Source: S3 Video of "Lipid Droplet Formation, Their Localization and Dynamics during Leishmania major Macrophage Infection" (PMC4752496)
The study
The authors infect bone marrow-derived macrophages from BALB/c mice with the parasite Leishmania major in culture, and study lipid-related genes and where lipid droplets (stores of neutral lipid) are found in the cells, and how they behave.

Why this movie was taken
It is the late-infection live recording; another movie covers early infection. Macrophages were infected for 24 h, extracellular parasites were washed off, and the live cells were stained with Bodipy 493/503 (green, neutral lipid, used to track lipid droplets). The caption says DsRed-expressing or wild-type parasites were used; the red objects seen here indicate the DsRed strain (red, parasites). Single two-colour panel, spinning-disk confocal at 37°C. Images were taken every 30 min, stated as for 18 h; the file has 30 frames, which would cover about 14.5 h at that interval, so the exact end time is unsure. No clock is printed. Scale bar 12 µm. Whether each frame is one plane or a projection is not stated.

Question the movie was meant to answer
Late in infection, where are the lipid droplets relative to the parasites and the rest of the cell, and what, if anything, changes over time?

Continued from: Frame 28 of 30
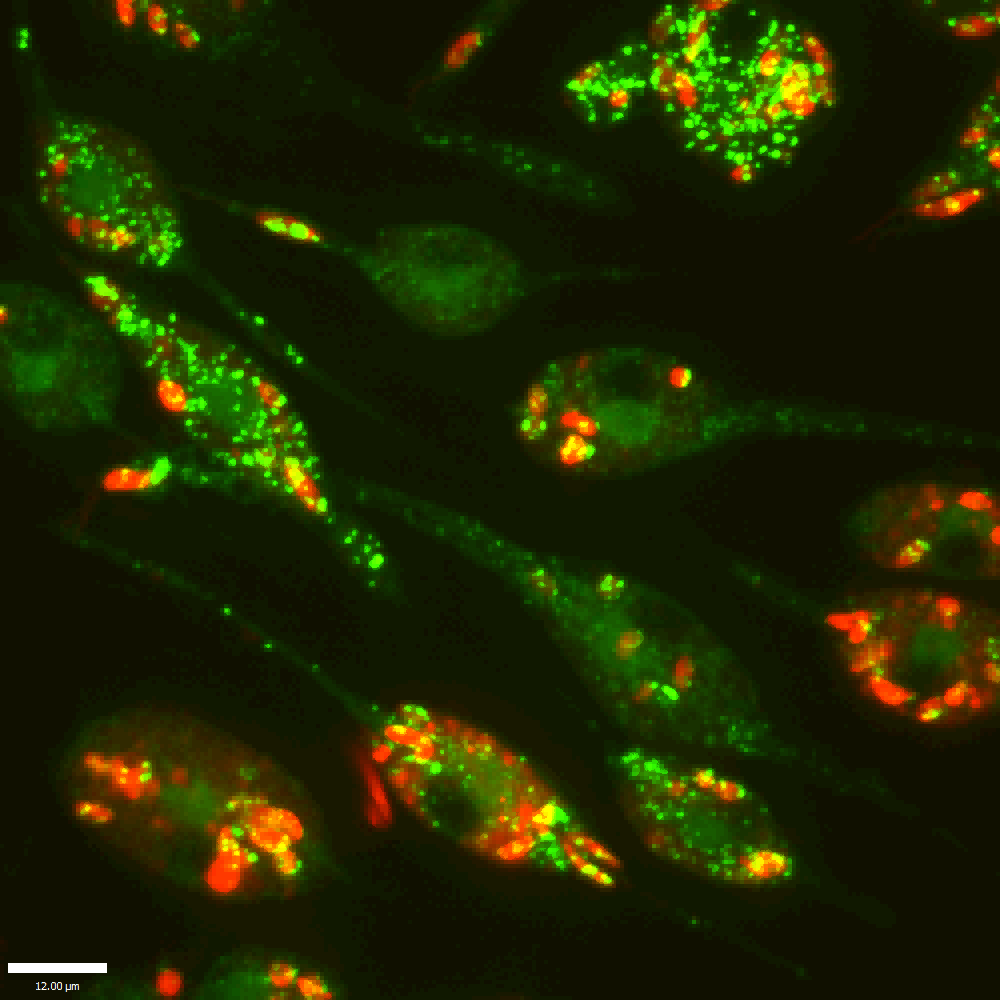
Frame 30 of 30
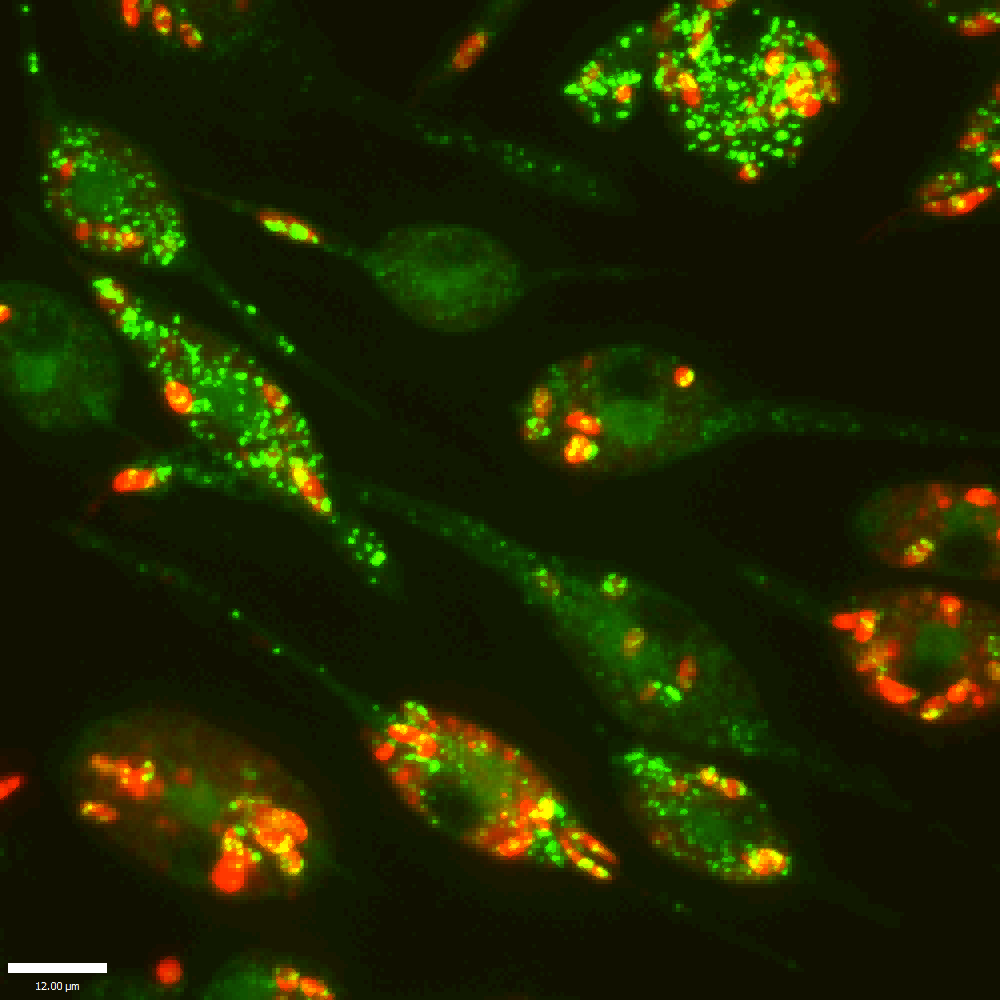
The slender parasite is gone from beside the heavily infected macrophage at 14 h, so their contact was brief and led to no visible uptake; it was probably a loose, motile promastigote. Another elongated parasite is caught at the edge of the view, beyond the large oval macrophage, with Bodipy signal over it. It could be the same cell, but nothing links the two positions. Its Bodipy is gone at 14.5 h while the DsRed image merely repeats, so this parasite too probably moved on within 30 min rather than losing lipid.

Retraction continues: the trailing thread's bead moves about 2.5 µm, the paired droplets about 1.5 µm, and the droplets in the oval macrophage's opposite thread about 3 µm, all toward their cells. The parasite beside the spindle cell keeps its thread, and its end lipid returns to about its former size, so the previous lengthening was brief, perhaps a host droplet passing behind it.

Overall, late-infection lipid droplets stay where they are, in host cytoplasm and at many parasites, moving mainly with their cells. Neighbouring macrophages differ persistently in lipid content, and no clear wave of droplet formation, loss or transfer to parasites appears.

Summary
Mouse macrophages store neutral lipid in droplets and hold *Leishmania major* in vacuoles that usually favour change from flagellated promastigotes to compact amastigotes. At 0 h (about a day after infection), many parasites are oval, but elongated and flagellated ones remain. Bodipy signal rises in nearly all cells until about 3.5 h, with roughly 40% of that rise in the first 30 min, and then changes by only about a tenth. This is probably dye uptake at least in part, so it is not proof of new lipid. DsRed fades slowly in the second half, probably bleaching. Droplets fill some macrophages and stay sparse in neighbours throughout. Many parasites keep the same Bodipy spots.

From the first hours the macrophages slowly draw in their processes, carrying droplets and parasites toward the cell bodies. The heavily infected cell's tapered end retracts more than 10 µm with its contents in order. The loose thread behind it shortens fastest, 7–9 µm per 2 h from about 3.5 to 11.5 h, then slows. An isolated flagellated parasite rounds up around 4–4.5 h. A small droplet-rich cell touches the rounded macrophage by about 7 h. A slender parasite is caught beside the heavily infected cell at about 13 h and is gone by 14 h. No parasite division, clear uptake or host-cell bursting is visible.

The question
The movie answers partly. Droplets lie both through the host cytoplasm, including processes, and at or beside many parasites (frames 1, 8, 16, 24, 30). Some cluster between parasites in the tapered end of the heavily infected macrophage. Many lipid spots travel with individual parasites, notably the two-spotted one in a thin process (frames 8–30), so the association is real. A spot inside the parasite cannot here be told from a droplet pressed against its vacuole. The study's fixed-cell 3D rendering shows lipid within a parasite's surface outline as well as in host cytoplasm, and in *L. donovani* infection host droplets gather on parasite vacuoles (PMC10898768), so both are plausible. Over time, position changes mainly through cell retraction. Macrophages also retract and round up in the study's early-infection recording, including some without visible parasites, so this need not be a late-infection effect. Brightness rises early (frames 1–8), but dye uptake confounds it. No clear droplet transfer to parasites appears, and there is no uninfected control.

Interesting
1. Parasite load alone does not explain host lipid: the rounded macrophage holds many parasites and is packed with droplets, whereas the large, heavily parasitised oval cell has few. Macrophage activation or lipid uptake may differ. I am confident of the difference, not its cause. Test by counting droplets and parasites in many cells alongside activation markers and uninfected controls.

2. The parasite beside the spindle cell shortens from about 10 to 6 µm at nearly constant width, with lipid at one end and a faint thread at the other. This could be late transformation with polarised lipid storage, but tilting could contribute and some of the end lipid may be host; confidence is low to moderate. Test with z-stacks, stage-specific reporters and electron microscopy.

3. Several peripheral parasites move body-first toward host cells. The two-spotted one roughly halves its distance to the central macrophage's body, from about 12 to 6 µm, and two flagellated ones slide about 8 and 11 µm with their flagella trailing. Shortening host processes may gather them. The movement is clear, the mechanism only probable. Test with a membrane or vacuole marker, actomyosin inhibitors, and uninfected or unilluminated cells to check for imaging stress.

